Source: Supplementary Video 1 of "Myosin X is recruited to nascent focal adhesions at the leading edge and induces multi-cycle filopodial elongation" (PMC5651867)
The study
The authors use multi-colour total internal reflection fluorescence microscopy (TIRFM), which lights only the part of the cell close to the glass, to follow myosin X together with actin or actin-regulating proteins in COS7 cells (African green monkey kidney) while filopodia form and elongate. Filopodia are thin finger-like projections from the cell edge. Overexpressing myosin X was already known to increase their number and length.

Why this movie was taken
It is the live recording of myosin X with actin during filopodium formation. The cell, on collagen-coated glass, expresses EGFP-myosin X (apparently green) and mCherry-actin (apparently red), with no knockdown or drug described. It is one small merged panel, a crop of the cell edge. The two lasers alternate, with a stated interval of 1.5 s, at room temperature (about 25 °C). The printed clock runs from 0 to 277 s over 186 frames. No scale bar is visible in the frames supplied.

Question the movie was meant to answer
Where and when do the myosin X and actin signals change at the cell edge and along a filopodium as it forms?

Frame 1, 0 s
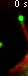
The edge of a COS7 cell is held out by a dense actin network just under the membrane, and filopodia rise from it as tight bundles of parallel filaments with their growing barbed ends facing outward. From other work, myosin X is a motor that, once paired into dimers, walks toward barbed ends, favours bundled actin, and carries or binds cargo such as integrins and Mena/VASP; it therefore gathers at filopodial tips, while actin subunits add there and the bundle drifts rearward. What is less clear is the start: whether myosin X clusters at the edge before, with or after actin locally builds up, and which of them leads as the protrusion grows. Recording both proteins next to the glass can give that order, though not by itself the cause.

At the start, the cell already has one mature filopodium: myosin X is packed into a bright cap at its tip, and an actin shaft runs back toward the cell. A second myosin X spot, cut off by the crop, is probably another filopodium's tip. Actin lines the cell margin, with myosin X weaker and diffuse there and stronger farther inside. The stretch of margin in the close-up has no distinct myosin X cluster and no protrusion, so it gives a baseline before any initiation.

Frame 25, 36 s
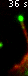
The cell margin is remodelling around one spot, perhaps the first step toward a new filopodium. By 36 s a compact actin knob stands out, but mostly because the neighbouring margin draws back and, on the side away from the mature filopodium, loses about half of its actin signal. The knob's own actin stays near its starting level and it has barely advanced. Myosin X is only faintly enriched at its outer side at 36 s, hardly above the speckle around it. Neither protein has clearly built up here yet, so the order cannot be read; the knob could also be a ruffle or a remnant of the retreating edge.

The mature filopodium's tip stays in place with its myosin X cap, though its base lies outside the view. A myosin X patch appears far back on the shaft at about 26 s and travels tipward, reaching the region just behind the cap by 36 s. Motors walking to barbed ends would do this; in other work, active myosin X moves along filopodial actin at about 0.3 µm/s [PMC5346999]. The cap is therefore probably supplied from the cell side while tip assembly balances the bundle's rearward flow.

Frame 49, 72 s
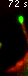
Myosin X now gathers at the knob, but the cluster does not hold and no filopodium emerges. A small spot is hinted at by 39 s, clear at 42 s, dips at 48 s, and is distinct again from about 51 to 66 s. By 72 s only weak, diffuse signal remains. Local actin rises only from about 45 to 50 s, by roughly a third by 57 s, so at this site a visible motor focus accompanies or slightly precedes the actin rise on a margin that already held actin. Motors are probably binding and leaving filaments not yet bundled tightly enough to retain them, though the spot could also be leaving the thin TIRF layer.

Actin then spreads along the margin. The recess beside the knob fills in, and the knob merges into a thicker, brighter band, more like broad edge assembly than a single growing bundle. Whether this primes a filopodium is still open.

The mature filopodium's cap stretches rearward while its front edge hardly moves. Myosin X patches run tipward along the shaft into the cap between 42 and 48 s, so motors joining from behind probably lengthen it.

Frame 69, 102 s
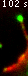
The cell now has a likely new filopodium, at the far end of the margin's actin band rather than at the earlier knob. The band's end begins creeping outward around 78 to 82 s and continues to about 100 s, becoming a short, tapered, actin-rich projection. Myosin X is only hinted at on its tip at 91 s, then is distinct from about 96 to 102 s. Actin was already building there, so a visible motor cluster follows actin at this site and appears during early extension. Actin filaments are probably converging into a bundle that can hold motors at its barbed ends, though a few frames do not yet prove a stable tip.

The original knob gains and loses myosin X again, at about 78 to 84 s. Its actin then shifts along the margin toward the mature filopodium, where myosin X reappears at 96 to 102 s.

The mature filopodium's cap becomes rounder as its rear edge draws tipward. Myosin X patches on its shaft still move mostly toward the tip, so the cap continues to be supplied.

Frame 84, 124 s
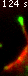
The new projection now keeps its motors but does not lengthen. Myosin X stays at its tip throughout, building up and spreading back along the actin by 117 s before weakening to a dimmer tip spot at 124 s. This persistence, unlike the short-lived spots at the old knob, strengthens the case for a nascent filopodium. Yet the tip shifts slightly back and swings outward from the cell, while actin behind it becomes dimmer. Motor accumulation alone is therefore not enough for immediate extension; filaments may be bundling, with tip assembly merely matching rearward flow.

The old knob flattens into a straight actin band running toward the mature filopodium's base, and the margin there advances, so it was probably remodelling edge actin. Myosin X spots there still come and go; the one at 124 s is too new to call an initiation.

The mature filopodium's tip slips back only slightly. A faint shaft patch near the cap drifts toward the cell between 102 and 107 s, but a brighter one appears mid-shaft by 118 s and moves tipward, reaching the cap's rear by about 124 s. The cap's rearward stretch at that time therefore probably reflects motors joining from behind.

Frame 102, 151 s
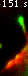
The margin now gains a second strong myosin X cluster, on the actin band near the old knob. Actin at this spot had been rising since before 124 s, while myosin X is faint until 130 s, jumps at 132 s and is compact from 138 to 147 s, sitting slightly proud of the actin. Here, then, actin clearly builds up first. The cluster then slides along the edge away from the mature filopodium, and by 151 s it is weaker and drawn out along a small actin bulge. Motors are probably being carried sideways as filament ends shift and converge, but no shaft has emerged.

The presumed new filopodium now looks doubtful. Myosin X fades from its outermost tip by about 142 s, but a moderate cluster holds slightly inward of it, on the actin, through 151 s. Its actin thickens into a blunt lobe and the adjoining margin advances, suggesting broad, branched assembly rather than one bundle.

The mature filopodium holds its length while myosin X fills more of its shaft, most strongly from about 138 s. Arrival from the cell is more likely than shedding from the cap, given the earlier tipward traffic, but the direction is less clear here.

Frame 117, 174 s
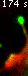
The margin now makes its clearest outward push so far, with myosin X at the leading corner. The recess between the two actin lobes fills by about 159 s, leaving one broad front. Myosin X is compact at 156 s and dimmer at 159 s; probably the same cluster slides away from the mature filopodium until about 162 s, then moves outward with the edge. It spreads along the front by 171 s and concentrates at a blunt corner by 174 s, slightly ahead of the brightest actin. Actin still came first, but myosin X now marks where extension is strongest. Branched growth is probably advancing the margin while filament ends converge at the corner; no narrow shaft is visible yet.

A second myosin X cluster persists on the old presumed filopodium's lobe, brightest at 162 to 168 s and still distinct at 172 s, then shrinks to a faint outer trace by 174 s as the lobe joins the front. That candidate therefore ends without a shaft despite holding motors for more than a minute, so a lasting cluster is not enough by itself.

The mature filopodium keeps its length as its cap rounds up and its shaft loses myosin X, ending the earlier filling.

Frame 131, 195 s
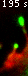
The cell now builds a real filopodium from the corner where myosin X had concentrated. The motors first gather: their signal, drawn out along the corner at 174 s, tightens into one compact spot by 177 s, then brightens and rounds up while advancing only slowly until 187 s. Extension then speeds up, with most of the outward travel coming by 195 s, when a narrow actin shaft joins the myosin X tip to the margin. So actin enriches the edge first, myosin X condenses there next, and elongation follows with the motors at the front throughout. Probably converging filaments form a bundle that retains motors, while actin assembly at its tip pushes the membrane; the order alone does not show that myosin X drives it.

A second myosin X spot on the neighbouring edge at 181 s disperses by 187 s without visibly merging, so only one cluster matured.

The mature filopodium keeps nearly the same length as its cap stretches rearward again.

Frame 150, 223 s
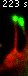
The new filopodium is now in sustained elongation, its shaft lengthening several-fold in 28 s until its tip passes the mature one. Extension is nearly steady, fastest early and perhaps a quarter slower after 210 s. Myosin X stays in one compact tip cluster with little on most of the shaft, so the motors keep pace with the growing end while actin fills in directly behind them. Subunits are probably adding at barbed ends faster than the bundle flows rearward. The slight slowing could reflect a longer supply route or greater membrane resistance.

The shaft becomes fainter toward its tip by 223 s, suggesting fewer filaments there or a lift from the TIRF layer. Actin at its root draws into a cone, anchoring the bundle in the edge network.

The mature filopodium carries a larger myosin X cap yet does not lengthen, so tip accumulation alone does not set growth. The two myosin X signals join at 219 s but are nearly separate by 223 s, so the tips probably only pass closely.

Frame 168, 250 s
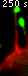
The new filopodium is shifting from fast growth toward balance. It lengthens by roughly a quarter overall, with about two-thirds of the outward travel done by 232 s. The tip then nearly stalls until about 240 s, makes a short second advance until about 245 s, and holds there until 249 s. By 250 s it has slipped back to about its 241 s position; one frame does not show whether it is a pause or the start of retraction. Myosin X stays in a compact tip cluster through all phases, so its presence does not set the growth rate. Probably tip assembly has slowed toward the rate of rearward flow. Faint myosin X now extends along the outer shaft, perhaps motors shed from the tip or arriving.

Actin at the root strengthens into a taller cone as the neighbouring lobe dims and flattens, so edge filaments are probably being drawn into the bundle. The recess toward the mature filopodium partly fills as the margin there advances.

The tips separate fully, confirming a close pass. The mature filopodium nearly holds its length, and its faint shaft myosin X shows no net direction, unlike the clear tipward traffic seen early on.

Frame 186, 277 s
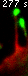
The new filopodium has passed from growth into slow net retraction. The slip back at 250 s was therefore not a one-frame wobble: the tip cluster moves rearward mostly by about 259 s, then only creeps, giving up a small fraction of the filopodium's length by 277 s. Tip assembly has probably fallen just below rearward actin flow. Myosin X is not lost first; its cluster stays bright and becomes drawn out toward the shaft, so motors remain at a tip that no longer advances. Faint myosin X on the outer shaft fluctuates without a clear direction.

At the root, the actin cone broadens toward the mature filopodium as the margin between them advances and the opposite margin draws back, so edge remodelling continues around the anchored bundle. The mature filopodium holds its length while myosin X fills more of its shaft.

Across the movie, actin enriches the edge, myosin X condenses there, and the shaft extends behind it. Myosin X marks the tip through growth, stall and retraction, which gives an order but not a cause.

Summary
COS7 cells push out their margin with a dense actin network and build filopodia by gathering filaments into parallel bundles. From other work, dimeric myosin X walks toward the bundles' barbed ends and collects at tips. Here, one mature filopodium keeps a myosin X cap while its tip slips back only slightly; its base is at first out of view and the margin beside it later advances. For about the first two minutes, myosin X patches run mostly tipward along its shaft into the cap. A first myosin X cluster on the nearby margin comes and goes (42–66 s) as actin thickens. A projection at the far end of the actin band holds a bright myosin X cluster from about 96 s, but merges into a broad lobe and loses it by 174 s. From 132 s another cluster forms on the actin band and, probably as the same cluster, slides along the edge and advances with it. It condenses at a corner by 177 s, and a narrow actin shaft is visible behind it by 195 s. Rapid elongation lasts until about 232 s, then stalls, resumes briefly around 240–245 s, and gives way to slight net retraction after about 249 s. Tip assembly has probably fallen from above the rate of rearward actin flow to just below it.

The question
Partly answered. The order at the edge differs between sites. At the first knob, a myosin X focus (39–42 s) accompanies or slightly precedes the local actin rise (from 45–50 s), although the margin already held actin. At the far projection (actin from about 78–82 s, myosin X from 96 s) and at the successful cluster (actin rising by 124 s, myosin X from 132 s), actin leads. Myosin X then condenses at 174–177 s, before the shaft emerges (187–195 s), and stays at the tip through growth (195–249 s) and slight retraction (250–277 s), while actin fills the shaft behind; myosin X on that shaft is faint and variable. The order of condensation before shaft growth is clear for this one filopodium. Dim early clusters could be lost in the speckle, the edge remodelled for over two minutes before emergence, and causation is untested.

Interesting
First, myosin X clusters can end without a shaft. The far cluster was nearly as bright near 117 s as the later successful one was at 138–147 s, and lasted over a minute, so neither brightness nor duration alone was enough. Stable initiation may also require sufficiently bundled filaments or a favourable place on an advancing edge. I am fairly sure of the outcome, but unsure why. Tracking many clusters alongside a bundling marker such as fascin, then depleting fascin, would test this.

Second, tip myosin X does not predict growth: the mature cap enlarges by 223 s without lengthening, and the new tip stays bright while retracting. In U2OS cells, filopodia with more myosin X likewise extend and retract more slowly [PMC11527427]. Another factor, perhaps Mena/VASP, formin or actin supply, may set the rate. I am confident of the mismatch in these two filopodia, less so of the cause. Imaging these proteins at tips while measuring actin flow by photobleaching would test it.

Third, the actin cone at the new filopodium's root grows by 250 s as the neighbouring lobe dims. Edge filaments may be drawn into the bundle, though local assembly or movement relative to the TIRF layer could look similar; I am unsure. Photoactivating actin in the lobe would show whether it enters the root.

